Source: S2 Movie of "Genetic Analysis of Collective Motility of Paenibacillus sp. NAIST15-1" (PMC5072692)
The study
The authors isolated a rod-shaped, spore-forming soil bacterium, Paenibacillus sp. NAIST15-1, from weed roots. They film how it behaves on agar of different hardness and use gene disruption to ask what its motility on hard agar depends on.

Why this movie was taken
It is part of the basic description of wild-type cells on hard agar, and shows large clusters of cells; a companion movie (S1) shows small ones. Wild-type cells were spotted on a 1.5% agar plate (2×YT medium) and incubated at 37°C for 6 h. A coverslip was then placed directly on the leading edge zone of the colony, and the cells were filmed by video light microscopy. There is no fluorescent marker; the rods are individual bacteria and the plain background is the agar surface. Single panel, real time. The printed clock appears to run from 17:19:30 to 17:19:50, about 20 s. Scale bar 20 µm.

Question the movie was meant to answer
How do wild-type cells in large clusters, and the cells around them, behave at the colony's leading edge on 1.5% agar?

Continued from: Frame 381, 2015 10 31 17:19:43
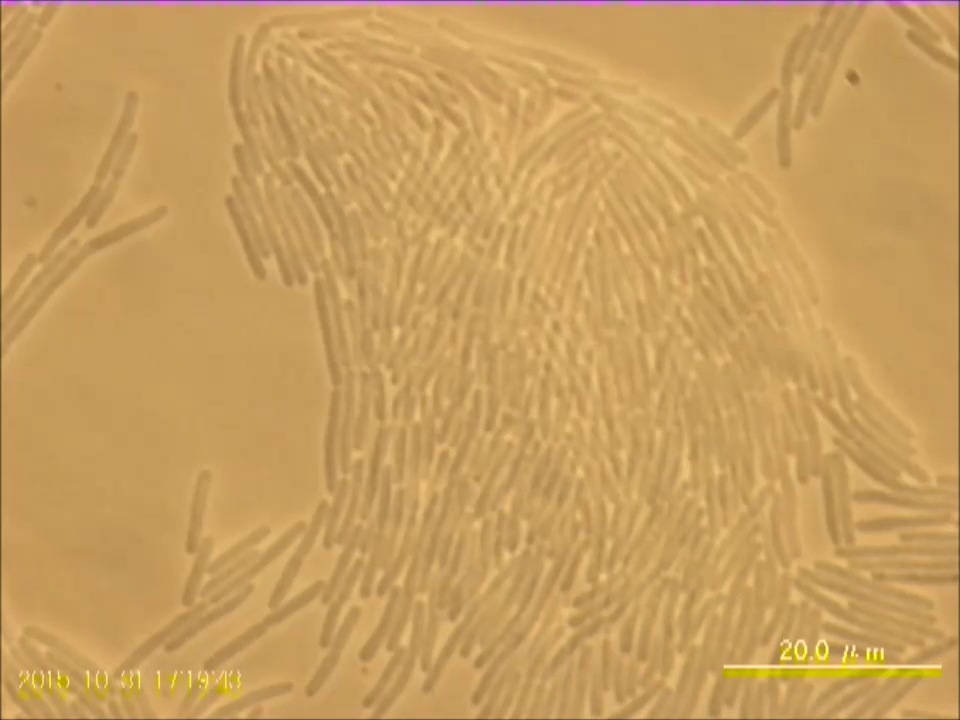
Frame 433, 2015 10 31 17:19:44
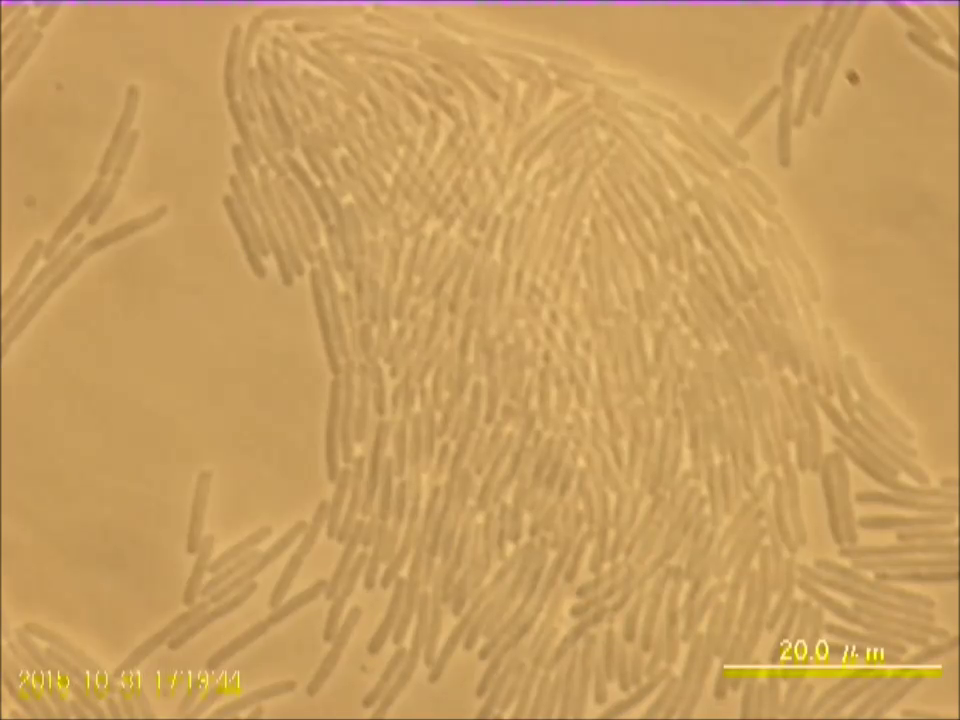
The raft keeps creeping lobe-first without breaking order, so propulsion still roughly balances edge resistance. Over one to two seconds the first lobe's crest gains about half a micrometre and its foremost flank rod nearly 1 µm, while the outer rods behind that cell stay put. Trunk rods move up by about 0.7 µm on the free side and 1.1 µm on the opposite side.

The raft is loosening at its rear corner on the free side: one long rod there moves only about 0.1 µm, while the cells ahead of it stream forward and a bare gap opens between them. Short oblique rods in the middle of the rear advance about 0.9 µm, as far as their longer neighbours, so being out of line does not stop a cell that is surrounded by the stream. Loss of contact or local friction at the margin probably holds the corner cell back.

The forked bundle's leading rod advances about half a micrometre, its partner less. The lone rod shifts only about 0.2 µm along its neighbour; contact may be slowing it, but one short interval cannot establish that. In the bundle it touches, the rod behind the outer one slides further back, by about 0.7 µm. The oblique rods beside the lower trunk advance only 0.3–0.4 µm, so recruitment remains unproven.

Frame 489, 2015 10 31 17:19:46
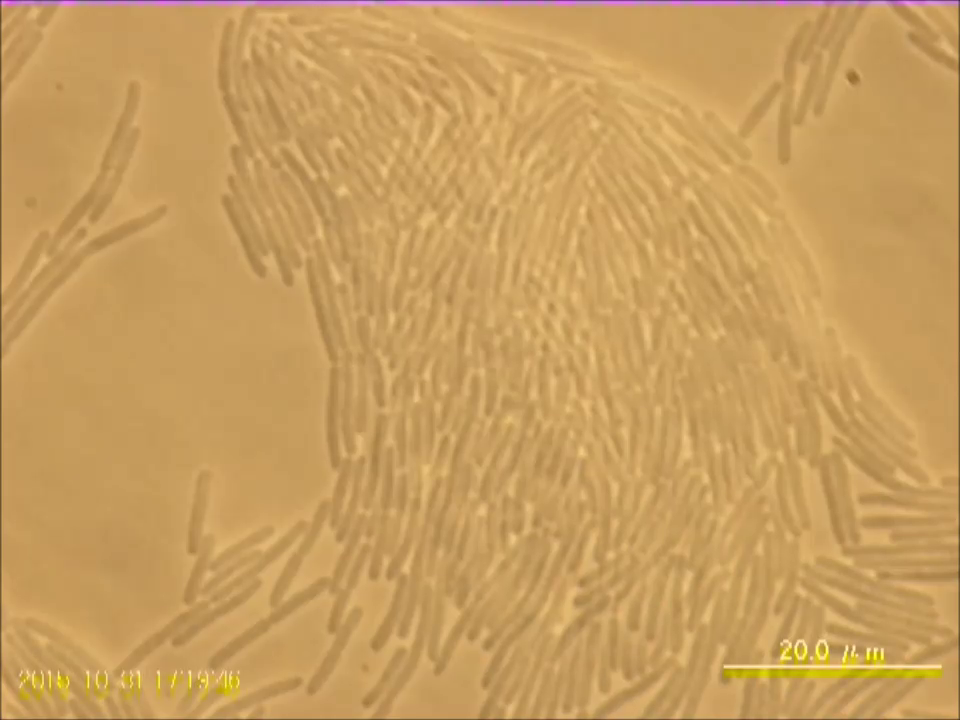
The raft keeps creeping lobe-first, still fed by trunk rods that outpace its front. Over about two seconds the first lobe's crest advances roughly half a micrometre and its foremost flank rod about 0.9 µm, partly sideways, while rods on the trunk's free side slide about 0.8 µm and those opposite more than 1 µm. The upright pair beside them keeps its place but is starting to lean, its rear ends swinging outward by a few tenths of a micrometre, probably sheared by the passing stream. At the raft's free-side rear corner, long rods still hardly move and the bare gap beyond them widens as the cells ahead slide about 1 µm forward. Cells that lose contact with the stream there are probably left behind. Short oblique rods in the middle of the rear travel with it.

The forked bundle's leaders gain no more than about 0.4 µm, slower than before, perhaps because their drive fluctuates or fluid ahead of them is scarce. The lone rod moves about 0.4 µm and begins to turn toward the line of the bundle, whose outer rod now shifts about 0.3 µm in the same general direction. Its other end rests on the raft's rim, so the rim may be pushing both.

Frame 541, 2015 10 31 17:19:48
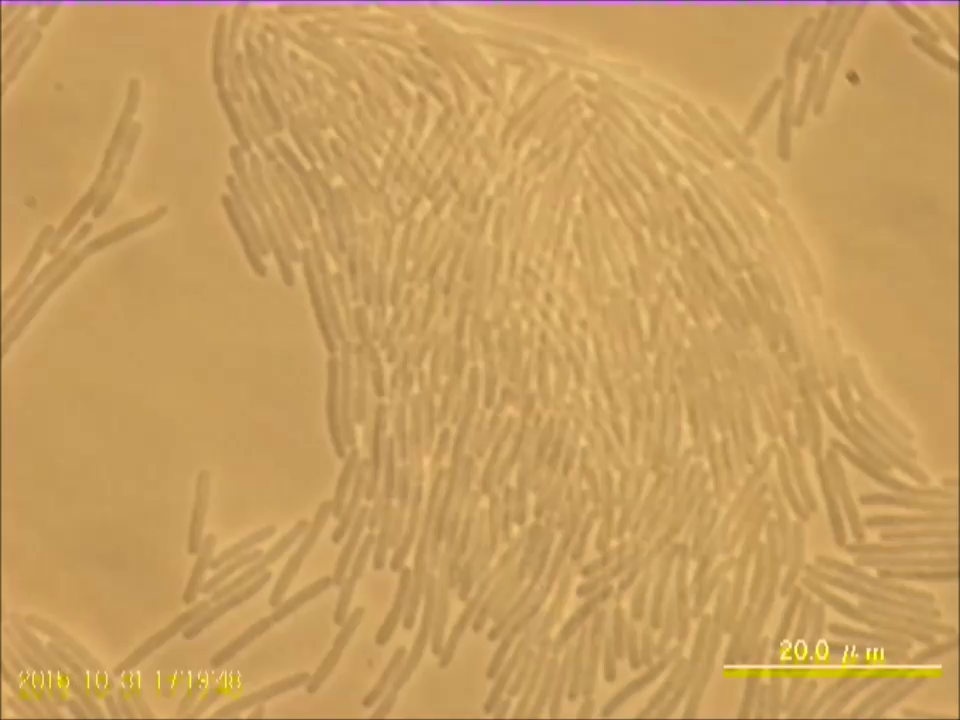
The raft keeps creeping lobe-first, and its rear corner continues to loosen because cells there do not keep pace. Over about two seconds trunk rods slide forward by about 0.7 µm on the free side and 1.1 µm opposite, while the first lobe's foremost flank rod advances about 0.8 µm, as much outward as forward, and the outer rods behind it stay nearly put. The front half of the raft is now heading more toward the first lobe's side than at first. At the free-side rear corner, long rods move 0.2 µm or less as cells ahead slide on by 1 µm, so the bare space between them opens further. Short oblique rods in the middle of the rear move 1 µm with the stream, which suggests that contact with the stream, more than a cell's orientation, decides whether it is carried along.

The upright pair leans further and a slit begins to open between its two rods, probably because passing trunk rods shear them. One oblique rod beside the lower trunk slips about 1 µm raftward without merging. The forked bundle's leaders gain only about 0.3 µm. The lone rod's near end moves about half a micrometre with the raft's rim while its far tip stays against the bundle, so the rod turns further; the bundle's outer rod shifts nearly 0.4 µm.

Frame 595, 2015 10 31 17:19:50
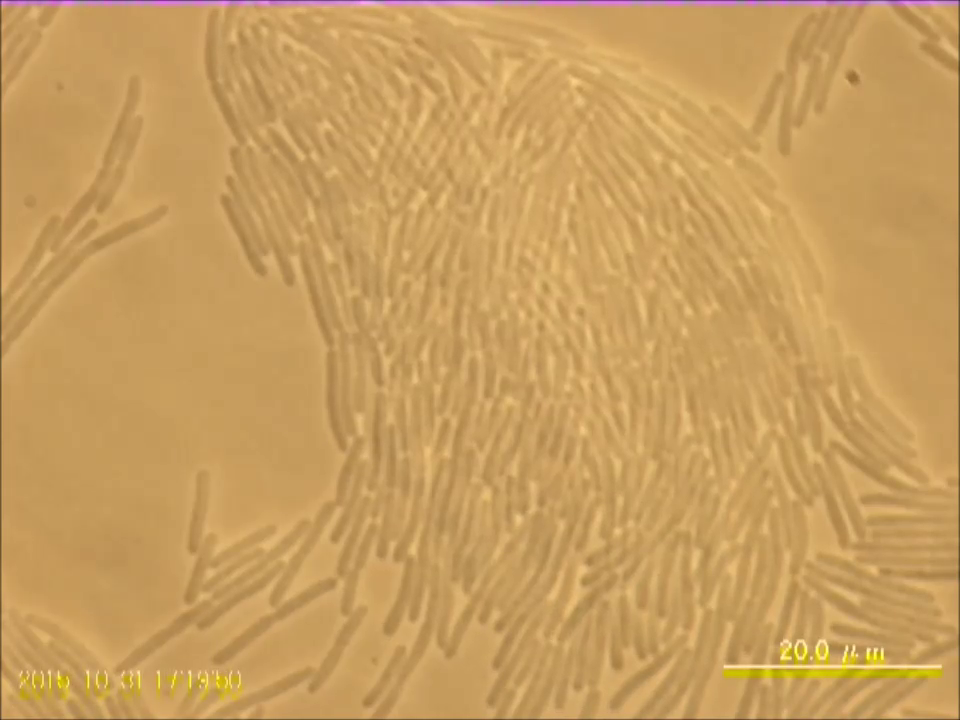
The raft keeps creeping lobe-first to the end of the movie, with no burst or reversal. Over about two seconds trunk rods slide forward roughly 0.7–1.1 µm and the first lobe's foremost flank rod about 0.8 µm, partly outward, while the outer rods behind it stay nearly fixed. At the free-side rear corner, long rods lag at 0.1–0.5 µm while the cells ahead move on by 1 µm. Short oblique rods farther in still keep pace with the stream. The upright pair leans more steeply and its two rods now stand clearly apart, as expected if the moving trunk shears them against the stationary crosswise cells.

The bundle touched by the lone rod shifts about 0.4 µm in the same general direction as that rod, while the lone rod, with its near end on the raft's rim and its far tip on the bundle, swings closer to parallel with it. The advancing rim probably turns the rod and may push the bundle through it, although a shared fluid film could do the same. One oblique rod beside the lower trunk slips about 1 µm raftward without merging, and the forked bundle's leader gains only 0.2–0.3 µm past its static branch.

Overall, the large cluster advances by internal sliding and drag at its edges, while small groups beside it move unevenly; the motor behind this remains unseen.

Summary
Large *Paenibacillus* clusters on hard agar advance as aligned rafts in which rods slide lengthwise past neighbours. The two-lobed raft is already moving in the first second, when trunk rods slide about 0.4–0.5 µm, and it never stops or reverses. The first lobe's crest creeps about 3.5 µm by 17:19:44, roughly 0.25 µm/s, and then leaves view. The trunk shears: rods move at about 0.3–0.4 µm/s beside bare agar, 0.5 µm/s in the middle and 0.6 µm/s on the opposite side, even past stationary crosswise cells. The second lobe's arches move forward faster than the rim, and by 17:19:44–50 the cleft has closed into one continuous curved front. Meanwhile the raft's front half speeds up from about 0.35 to 0.5 µm/s and its heading swings about 15° toward the first lobe's side. Some outer flank rods stay anchored. From about 17:19:41 long rods at the free-side rear corner are left behind as a bare gap opens. The upright pair beside the trunk leans and splays from 17:19:43. Self-propulsion, probably flagellar, against edge friction and surface tension explains this best, although no motor is visible.

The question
The movie answers this partly. Cells in the large cluster move persistently, in one general direction and in close alignment, with internal sliding and without dispersal. Cells around it are mixed. The forked bundle's leaders advance about 8 µm without touching the raft, while their side branch stays still; the bundle's rear is out of view, so pushing from behind is not excluded. The lone rod creeps to a neighbouring bundle, crosswise rods beside the trunk creep about 1–2.5 µm away from it, and oblique rods slip raftward without clearly merging. In the companion movie of small clusters, one cluster also advances at about half a micrometre per second while well-separated rods stay put. In *P. vortex*, too, movement is collective and never rapid in isolated cells (PMC2268691). In the companion movie of wild-type cells flooded with water, the dense groups break up and cells swim; a non-wandering *cmoA* mutant does likewise, so swimming flagella alone may not suffice on hard agar. Twenty seconds and one raft cannot show the cluster's long-term path, recruitment or mechanism. The coverslip may have altered the fluid film, or the oxygen supply, since *P. vortex* diluted into liquid loses motility under one without air bubbles (PMC2268691).

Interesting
1. The two lobes merge beneath rim rods that lie along the front. Surface tension may bend outward-pushing rods into a confining belt; in *B. subtilis* it restricts colony expansion until surfactin weakens it (PMC4616241). The merging is clear; the cause is a guess. Track rods in uncovered colonies while varying agar moisture or adding surfactant.

2. The forked bundle's leader slows from about 0.7 µm/s at first to about 0.15 µm/s after 17:19:44. It may lose fluid, or contact with followers, as the bundle extends. The slowing is fairly certain; the cause is not. Relate speed to contact in many small groups, label flagella, and change humidity.

3. The lone rod turns about 20° toward parallel with the bundle it meets (17:19:44–50), and the bundle's outer rod then shifts about 1 µm. The rod's near end rides on the raft's rim throughout, so the raft probably turns it. Contact may also start pinned cells: a second rod of the bundle slid over 1 µm soon after contact, but a third had already slid about 1 µm before it. The turn is fairly certain; causation is weak, being a single case. Score many encounters, and mix labelled flagellum-less cells with wild type.

